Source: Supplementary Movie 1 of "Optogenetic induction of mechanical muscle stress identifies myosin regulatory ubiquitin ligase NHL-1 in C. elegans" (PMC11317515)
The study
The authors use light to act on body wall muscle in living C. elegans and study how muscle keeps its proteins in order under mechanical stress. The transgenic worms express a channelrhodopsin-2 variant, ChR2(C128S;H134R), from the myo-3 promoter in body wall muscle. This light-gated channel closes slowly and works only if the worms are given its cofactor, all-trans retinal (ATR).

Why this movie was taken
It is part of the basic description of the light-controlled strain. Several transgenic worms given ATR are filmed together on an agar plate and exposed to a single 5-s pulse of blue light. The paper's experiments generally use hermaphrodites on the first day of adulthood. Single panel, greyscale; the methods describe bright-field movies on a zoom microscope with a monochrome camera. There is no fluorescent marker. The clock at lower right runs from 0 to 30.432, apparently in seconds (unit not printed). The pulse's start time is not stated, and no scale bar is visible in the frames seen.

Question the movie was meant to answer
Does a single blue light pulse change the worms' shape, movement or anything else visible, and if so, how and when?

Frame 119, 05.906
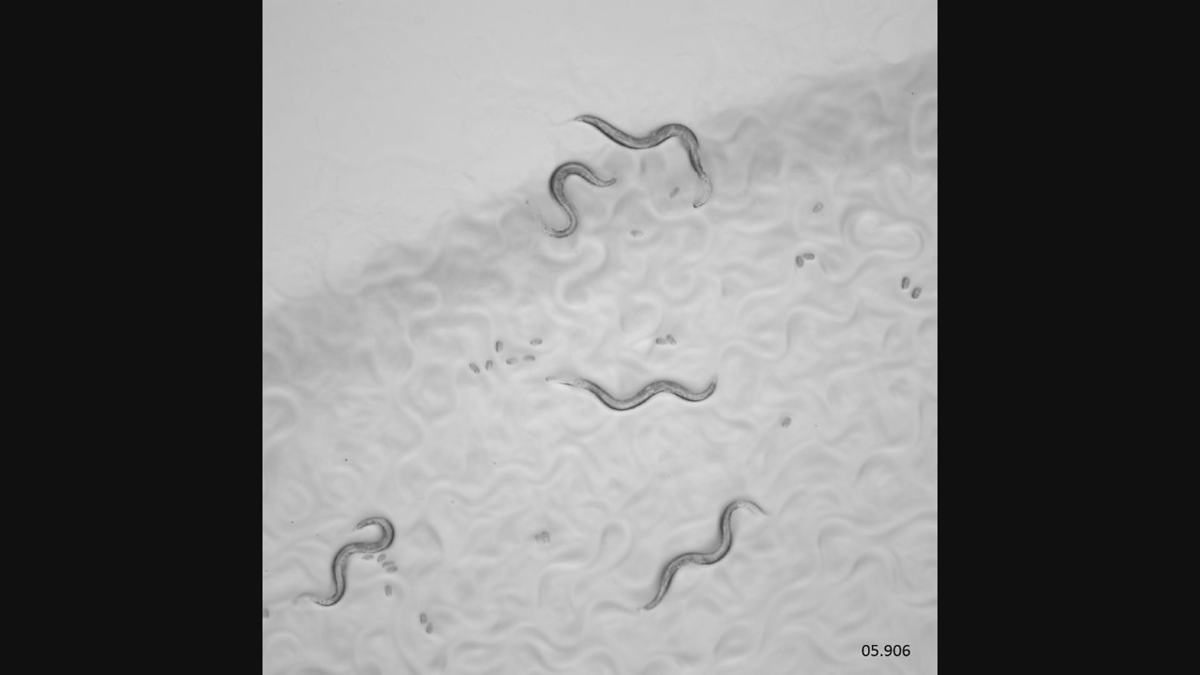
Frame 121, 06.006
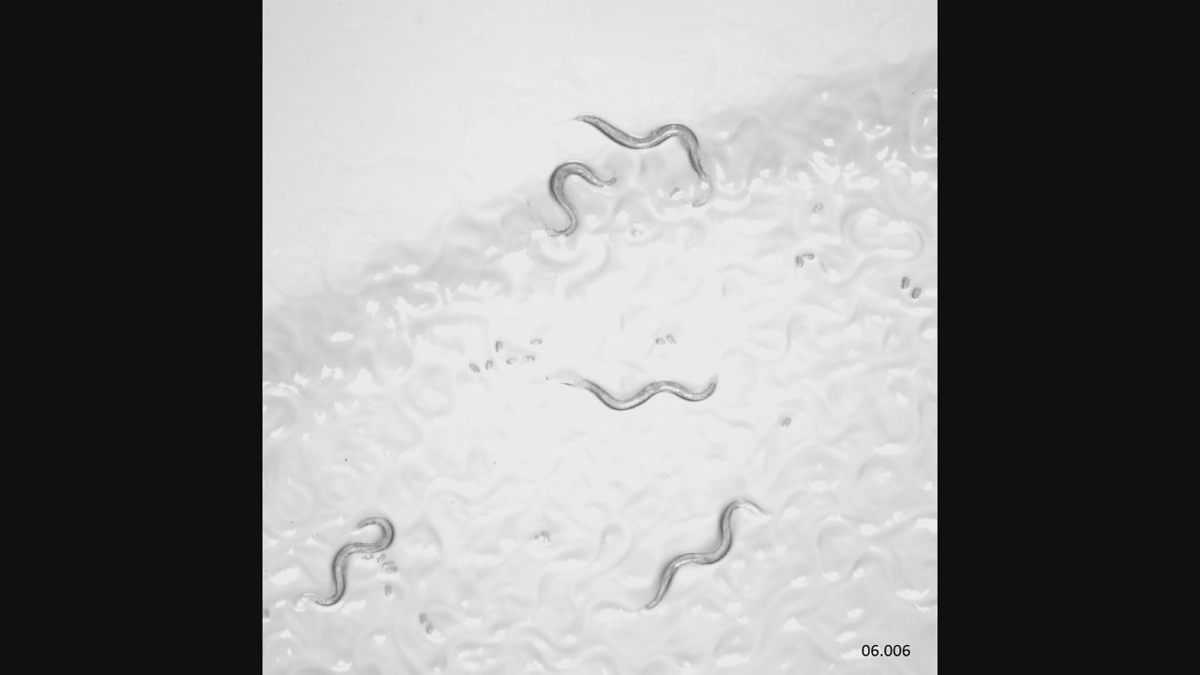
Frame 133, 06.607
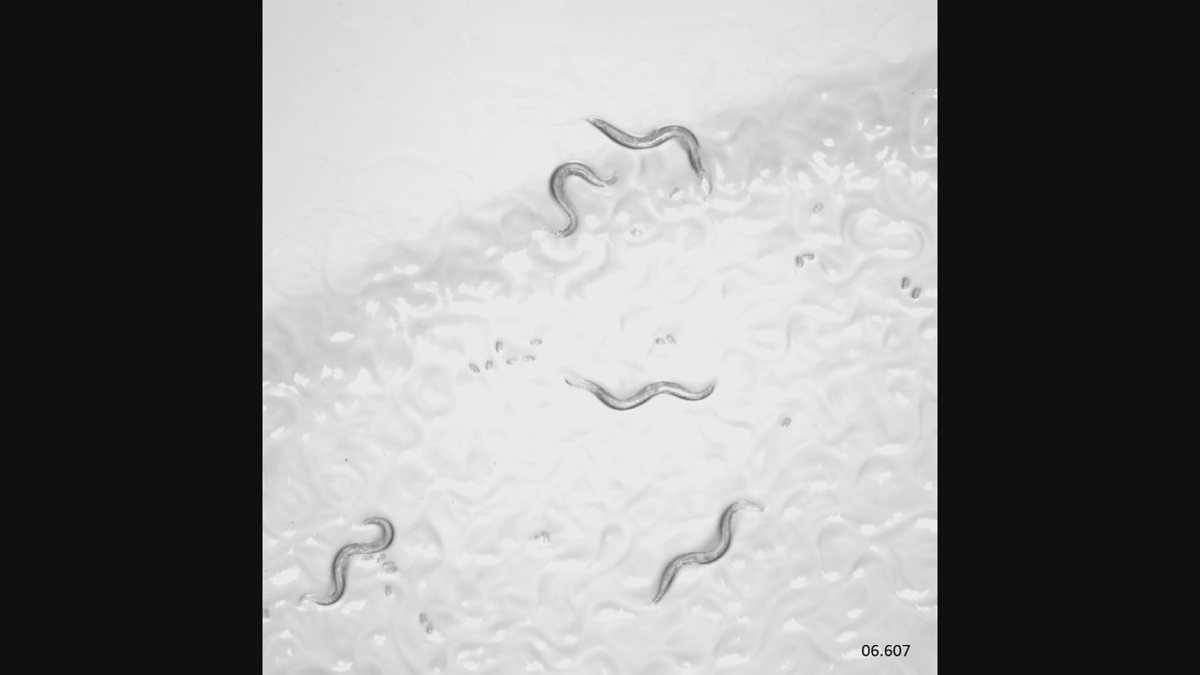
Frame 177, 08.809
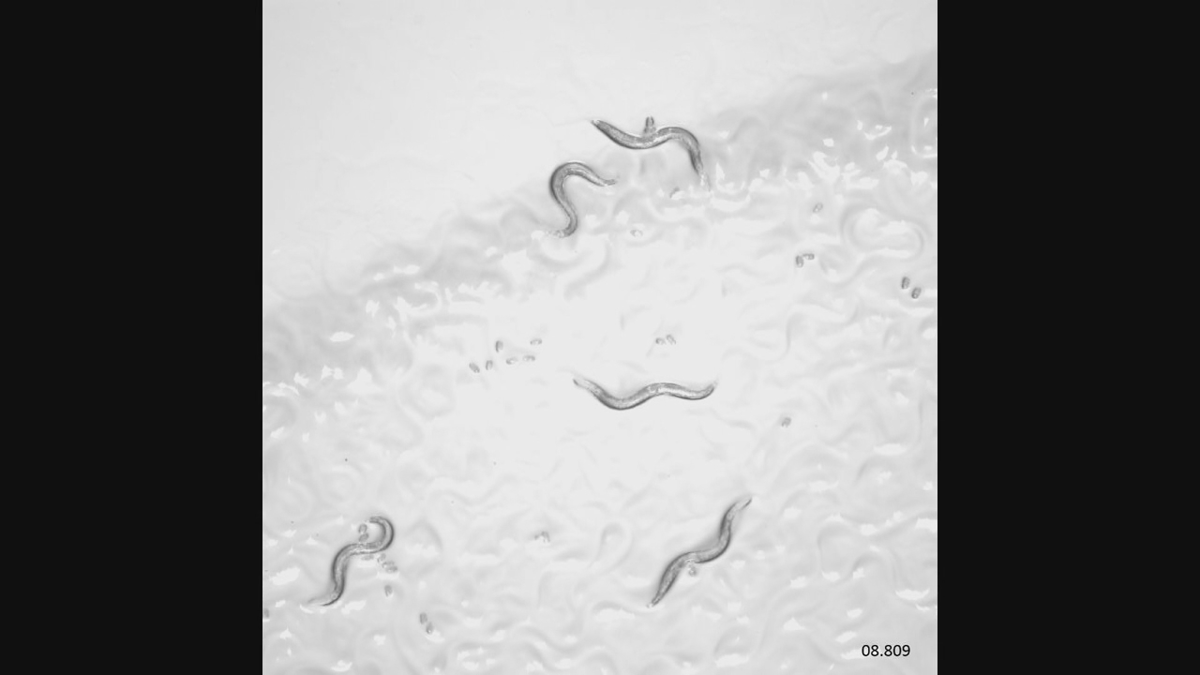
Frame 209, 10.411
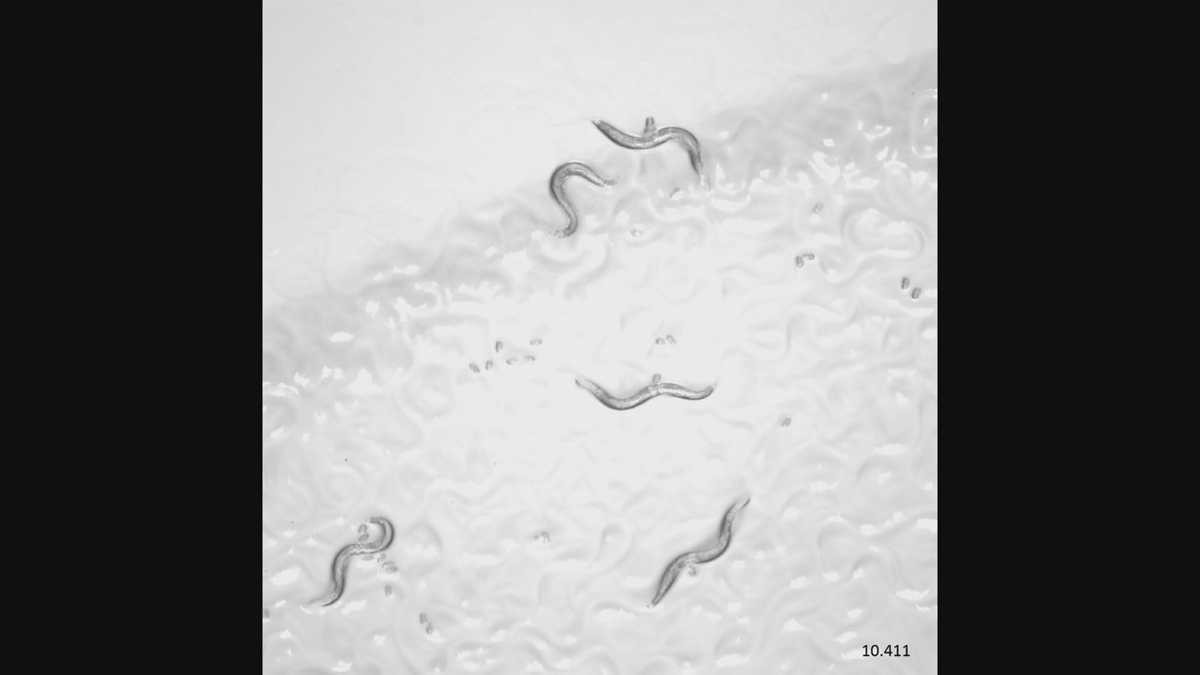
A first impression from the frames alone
Shortening is nearly synchronous across worms, but first egg release is spread over more than six seconds. Frames: shortening begins about 0.2 s after the field brightens and reaches about a fifth of body length in every worm. First eggs appear at about 7.1, 7.4, 7.9, 8.9 and 13.6 s, roughly 1.1 to 7.6 s after onset. A uniform muscle input therefore gives a very non-uniform reproductive output. Established: myo-3 is also active in vulval muscle, and egg laying in C. elegans depends on uterine filling and on mechanical coupling with body muscle. Inference: egg release may behave as a threshold process. Three routes could set the delay: passive squeezing of the uterus, direct ChR2 opening of the vulva, or stretch feedback that excites the vulval muscles. Uterine egg load or vulval state may be the variable that differs between animals.

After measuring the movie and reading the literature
Light-squeezed worms eject first eggs at different times
After the same flash of blue light made their muscles contract, each of five worms pushed out its first egg at its own moment, four of them between 1.1 and 2.9 seconds and the fifth 7.6 seconds after the light came on.

No movie without the cofactor exists, uterine eggs cannot be counted and vulval activity is not imaged. The cause of the delays is therefore untested, and what follows covers five worms.

The field brightens at clock 6.0 and dims by 11.2. Contraction picks up within 0.2-0.5 s in four of five worms, cleanly in two; two others were already pulling in at one end, and the fifth, B, was moving throughout. First eggs appear in five of five, at 7.1, 7.4, 7.9, 8.9 and 13.6 s. A step detector beside each vulva finds these times while boxes on the opposite flank do not, and the images agree. The first reader's egg times are correct.

The contrast is weaker than stated. Four of five first eggs lie within 1.8 s; the six-second spread is one worm. That worm also appears to have shortened least, about 13% against 19-23%, though its faint end makes the trace unsure. Across the five, more shortening tends to go with earlier eggs (rank correlation 0.7, not significant). A uniform muscle input is thus not established.

In C and B the egg came when shortening had nearly levelled off, and B laid 2.4 s after the light ended, still contracted. In E and D the egg came while shortening continued. Each egg appears within one 0.1-s sample. A tiny body jerk at release is clear in some patches but not in others. I favour pressure plus a vulval gate that opens at different moments, at about even odds. Passive squeezing, direct drive of vulval muscle, stretch feedback and unequal contraction all remain open. A threshold is not shown.

In the second movie, after ten earlier pulses, one of six intact worms clearly ejects an egg, 13.0 s after light on; five do not at the frames sampled. This is one late event and weak support.

The source paper reports egg expulsion and draws it in Fig. 1d; the reply to reviewers describes it for this movie. No latency was found in the passages, Fig. 1 or supplement text read. The nearest paper I opened, PMC12633729, plots first-egg times per animal after optogenetic drive of vulval muscle or HSN, and concludes that vulval opening and internal pressure are separate components. PMC5142809 finds that VC-driven shortening is not sufficient to drive egg laying. What remains new is small: body-wall drive, with shortening and first egg timed in the same worms.

Verdict: egg times are real; synchrony and uniformity only partly hold; mechanism cannot be told. A new case of a known kind.

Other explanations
1. Non-uniform contraction (ChR2, ATR or animal state): the late worm is squeezed less. For: B shortened 13% versus 19-23%; rank correlation of shortening with latency 0.7. Against: n = 5, B's trace is unsure, and among the other four A is second to lay but shortened least. About 0.22.
2. Direct ChR2 drive of vulval muscle as the main cause (myo-3 activity there is taken from the first reader, not tested). For: vulval-muscle ChR2 gives first eggs in about 80% of worms. Against: nothing in this movie; it may be the gate-opener of the favoured account. About 0.12.
3. Stretch feedback through the egg-laying circuit as the main cause of delay. For: acute injection activates that circuit, as cited in PMC12633729. Against: no activity data here. About 0.1.
4. Spontaneous laying. For: earlier eggs lie beside worm E. Against: no egg seen in 6 s before light, then 5 of 5 within 7.6 s; active phases about 20 min apart (PMC2887794 abstract). About 0.04; no ATR-free control to exclude it.
5. Imaging artefact. Against: flank controls show no such step; eggs persist after light-off; B's egg appears in the dark phase. About 0.02.

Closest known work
Nearest, opened: PMC12633729. ChR2 in vulval muscles or HSN, 30 s light; Fig. 5 plots first-egg time per animal (legend read, figure not viewed); about 4 s for HSN on control plates, 10 s on high sorbitol. Same: per-animal first-egg latency after optogenetic drive, and a pressure-plus-opening model. Differs: no body-wall-muscle drive, no comparison with shortening time. What is left as new: those two features, in five worms.
PMC5142809 (opened by passages): unlaid eggs promote the active state; VC-ChR2 shortens the body but is not sufficient to drive egg laying.
PMC11317515 (source, opened by passages): reports ejection, no timing found.
PMC5863043 (opened by keyword): no match for egg, vulva or channelrhodopsin.
PMC4731793, PMC2887794: abstracts only.
Medrano and Collins 2023 and Kopchock 2021, cited in PMC12633729, may be closer; not returned by search, not read.

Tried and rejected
Automatic outline for length failed on transparent ends and glare; hand-traced centrelines used. Body width was rejected as a pressure measure: threshold shifts with illumination and B's egg enters the line; taken at face value it gave no consistent widening. First crop for C missed the worm. Egg-box texture also changes at light on/off, so steps at frames 121 and 223-225 were not counted as eggs. Body jerk as a pressure sign: unclear in E2, C2 and A. Searches on mechanosensory feedback and on muscle ChR2 with egg expulsion gave, besides the source paper, no paper reporting egg latency under body-wall ChR2; limited to open-access titles and abstracts.

